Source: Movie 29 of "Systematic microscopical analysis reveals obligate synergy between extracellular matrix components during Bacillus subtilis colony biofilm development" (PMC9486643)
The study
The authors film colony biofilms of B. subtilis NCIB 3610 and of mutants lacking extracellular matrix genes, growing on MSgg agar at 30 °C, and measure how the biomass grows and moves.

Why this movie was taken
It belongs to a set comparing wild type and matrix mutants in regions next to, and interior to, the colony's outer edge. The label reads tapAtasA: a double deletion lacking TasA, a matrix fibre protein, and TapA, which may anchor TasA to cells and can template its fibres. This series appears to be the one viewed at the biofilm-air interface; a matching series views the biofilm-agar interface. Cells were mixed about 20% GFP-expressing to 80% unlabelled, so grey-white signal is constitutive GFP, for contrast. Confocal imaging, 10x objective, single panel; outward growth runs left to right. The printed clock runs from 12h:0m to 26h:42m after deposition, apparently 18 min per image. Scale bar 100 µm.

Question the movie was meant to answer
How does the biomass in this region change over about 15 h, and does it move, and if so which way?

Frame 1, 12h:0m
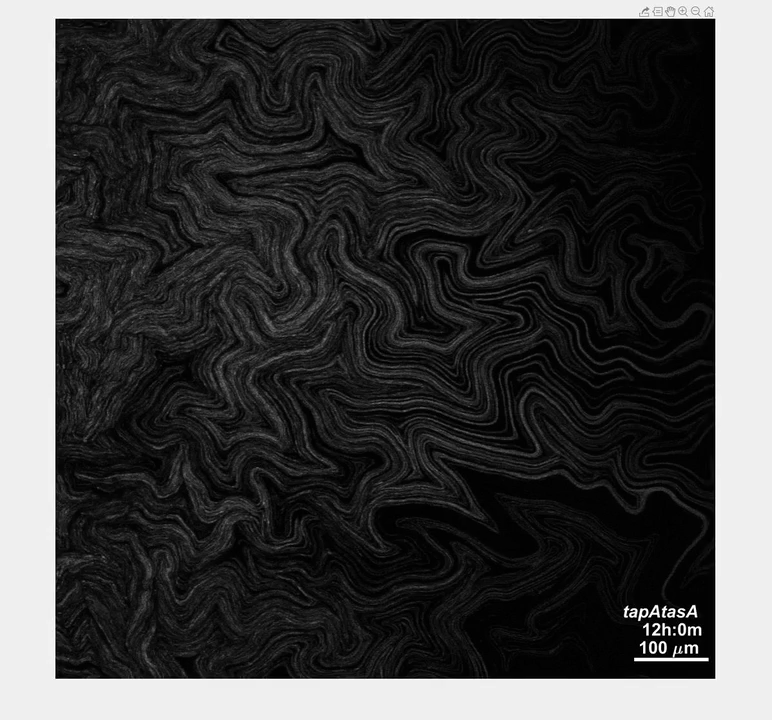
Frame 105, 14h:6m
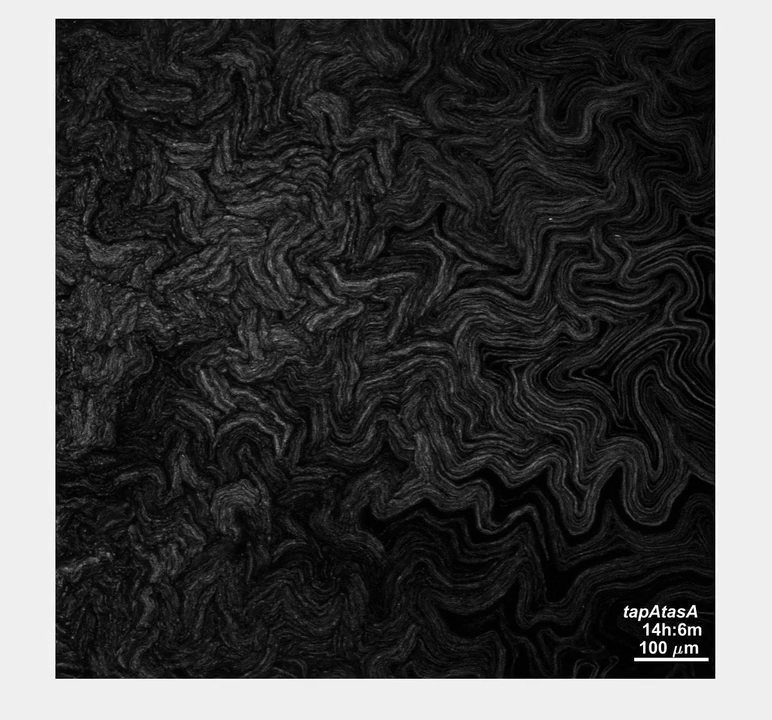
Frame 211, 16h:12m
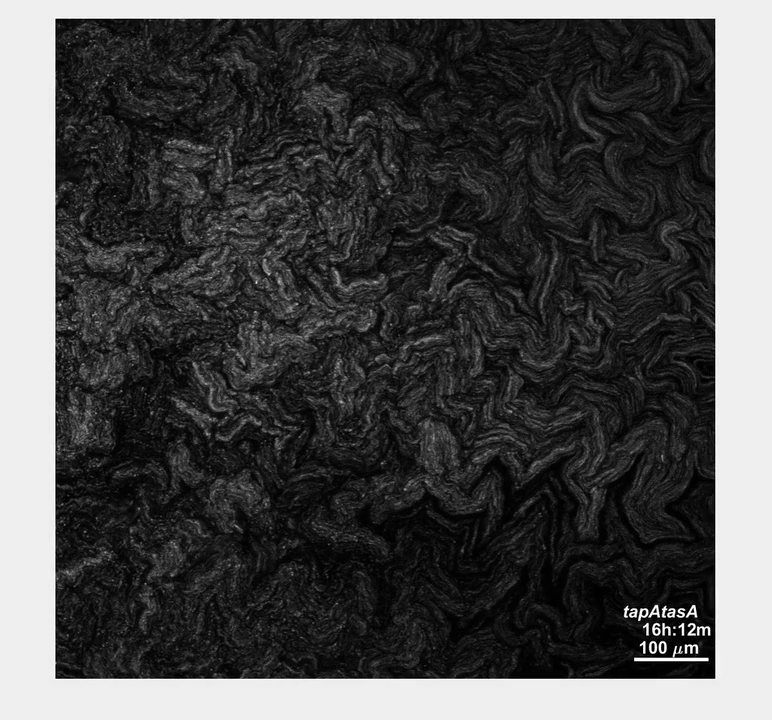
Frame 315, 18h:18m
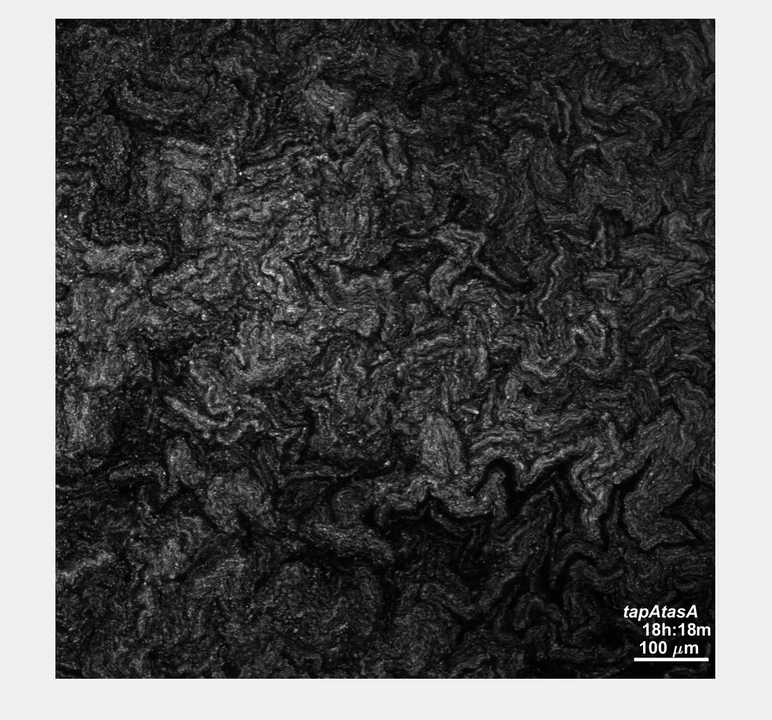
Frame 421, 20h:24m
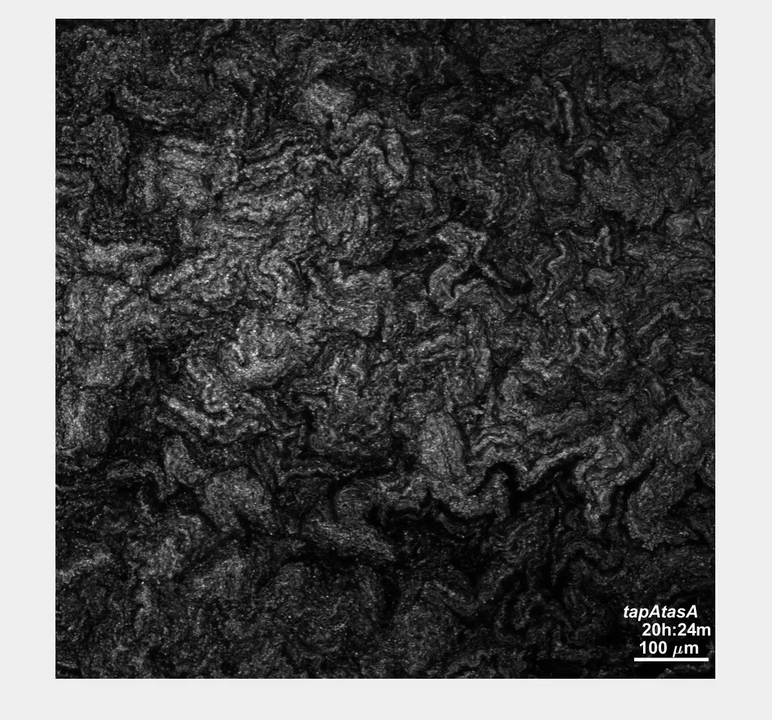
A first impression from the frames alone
A void at a three-way meeting of bundles collapses into a Y-shaped seam that stays a landmark. At 12h nested loops surround an open dark core. By about 13h12m this has become a dark, three-cornered gap where bundles of different direction meet, and by 14h6m most of it has closed into a Y-shaped junction. A dark pocket and cleft beside the junction remain through the last frames, when most nearby lines have turned speckled. In aligned layers such a three-way meeting resembles a -1/2 orientational defect (established knowledge). Inference: defects in chain alignment may set where gaps form, close last and leave permanent clefts. If so, early chain topology would help fix the later pattern of the mutant layer.

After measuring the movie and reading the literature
Three-way gap becomes a lasting seam
In one bacterial colony lacking a matrix fibre, folding cell chains left a dark three-cornered gap that narrowed to a Y-shaped seam still visible 14 hours later, but in none of six movies did such meeting points forecast lasting dark pockets beyond how dark they already were.

As B. subtilis chains grow on agar they fold, and the folds pack against each other. In this tapA tasA movie one fold leaves a dark hollow that by 13.2 h is a three-cornered gap between bundles of three directions. Measuring chain direction confirms the reader's guess for this one site: it holds a -1/2 orientational defect. The finder was checked on synthetic defects. At 12.0 h the nested loop's tip is instead a +1/2, and the -1/2 settles in the hollow by 12.6 h. A -1/2 can then be linked in every image to 26.7 h, but flow tracking disagrees by 15 px at the end, so its late identity is approximate. The gap narrows sharply by 14.1 h; a Y-seam and dark cleft remain to the last frame as a relative low in a field that triples in brightness.

The inference was that early defects set which gaps last. The tests it needs came out against it. In 6 of 6 movies -1/2 points at 13.2 h were darker late than position-matched points (main movie 0.310 against 0.452), but in 0 of 6 were they darker than points of equal early darkness (0.302, p=0.64 in the main movie). In 0 of 6 were late pockets closer to early -1/2 points than chance. Only 10 of 32 very dark -1/2 sites stayed in the darkest tenth, against 43% of equally dark places away from them. Some runs even had -1/2 points ending less dark than matched points. The better reading is partial inheritance of early gaps, with the defect as a marker. Inheritance is itself incomplete (correlation 0.49), small effects could be missed, and -1/2 persistence above chance in tapA and sipW is unexplained.

Cause and content are untested. The movie is a maximum projection with about 20% labelled cells, so empty space and unlabelled cells look alike. Wild type was not opened.

The source paper mentions nematic chains and defects, citing earlier work; the figures viewed (3, 5, 6, 7) measure motion and volume, not orientation. The nearest paper, PMC6533293, already has folding-made, stationary trefoil defects in B. subtilis, with lift-off there; Myxococcus work links -1/2 defects to holes. What is left is one long-lived dark seam and a six-movie negative result. Labelling all cells and taking z-stacks would decide whether the pocket is a hole.

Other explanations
1. Defect topology itself sets which gaps persist and where the late pattern forms (first reader's inference). For: one followed site, and -1/2 points darker late than position-matched points in 6 of 6 movies. Against: no excess over equally dark points in 0 of 6; late pockets 23.8 px from early -1/2 points against 25.9 by chance (p=0.105) in the main movie, p=0.12-0.88 in the other five; -1/2 defects persisted near chance in the main movie (0.24 against 0.20). About 8%.
2. The late pocket is filled with unlabelled chains. For: only about 20% of cells are labelled, and broad dark patches occur in these movies. Against, for the early gap only: signal is near the floor (1.8; field 1st percentile 2.3), which unlabelled cells would also give, and chain walls visibly close on it. Cannot be excluded; about 40% for the late pocket, compatible with the best explanation.
3. Spurious -1/2 detections in low-signal areas. Against for the early focal case: three-cornered texture plain by eye, synthetic tests pass. Likely for many defects after about 18 h. Under 5% for the early focal case; it would dilute the late persistence counts.
4. Material around the gap piles up and brightens, leaving the pocket behind. For: field median triples while the pocket minimum stays about 10-14. No depth in the movie to separate it; compatible with the best explanation.

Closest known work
PMC6533293 (opened), Emergence of active nematics in chaining bacterial biofilms: the nearest. Same: B. subtilis chains fold and make +1/2 and -1/2 defects; -1/2 are trefoil-like, stationary and arise at junctions; dark lines separate domains. Differs: LB at 21 °C, strain 168 derivative, stress build-up and vertical lift at -1/2 points, not dark gaps.
PMC11754464 (opened), Myxococcus xanthus: says, citing earlier work, that -1/2 defects favour holes in the monolayer. Differs: gliding, non-growing cells.
PMC13469578 (search opening only): holes and defects in animal cell layers. Not opened.
Left as new: one long-lived dark seam at a -1/2 in a tapA tasA colony, and the negative result that -1/2 points add nothing to early darkness in 6 of 6 movies.

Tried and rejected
Main movie: smoothing of 5 and 7 px, starts at 12.3-14.1 h, isolated defects (12 px) and end at 18.3 h gave no -1/2 effect beyond early darkness (matched p=0.64-0.995). Without flow even the position-matched effect vanished (p=0.24, matched p=0.96). bslA +1/2 points were slightly darker late than matched points (p=0.02), dropped as one of many tests. Persistence of -1/2 within 8 px from 13.2 to 26.7 h against chance: main 0.24 / 0.20, tasA 0.23 / 0.17, epsH 0.29 / 0.24, bslA 0.18 / 0.18, sipW 0.30 / 0.14 (+1/2 0.28), tapA 0.47 / 0.15 (+1/2 0.31); tapA and sipW thus go against a flat 'no persistence' reading. Flow was weakest in bslA (warped correlation 0.76 at the late step) and had to bridge frame shifts of about 9 px (sipW) and 14 px (tapA). mmc26 was opened as the expected wild type but is labelled bslA.

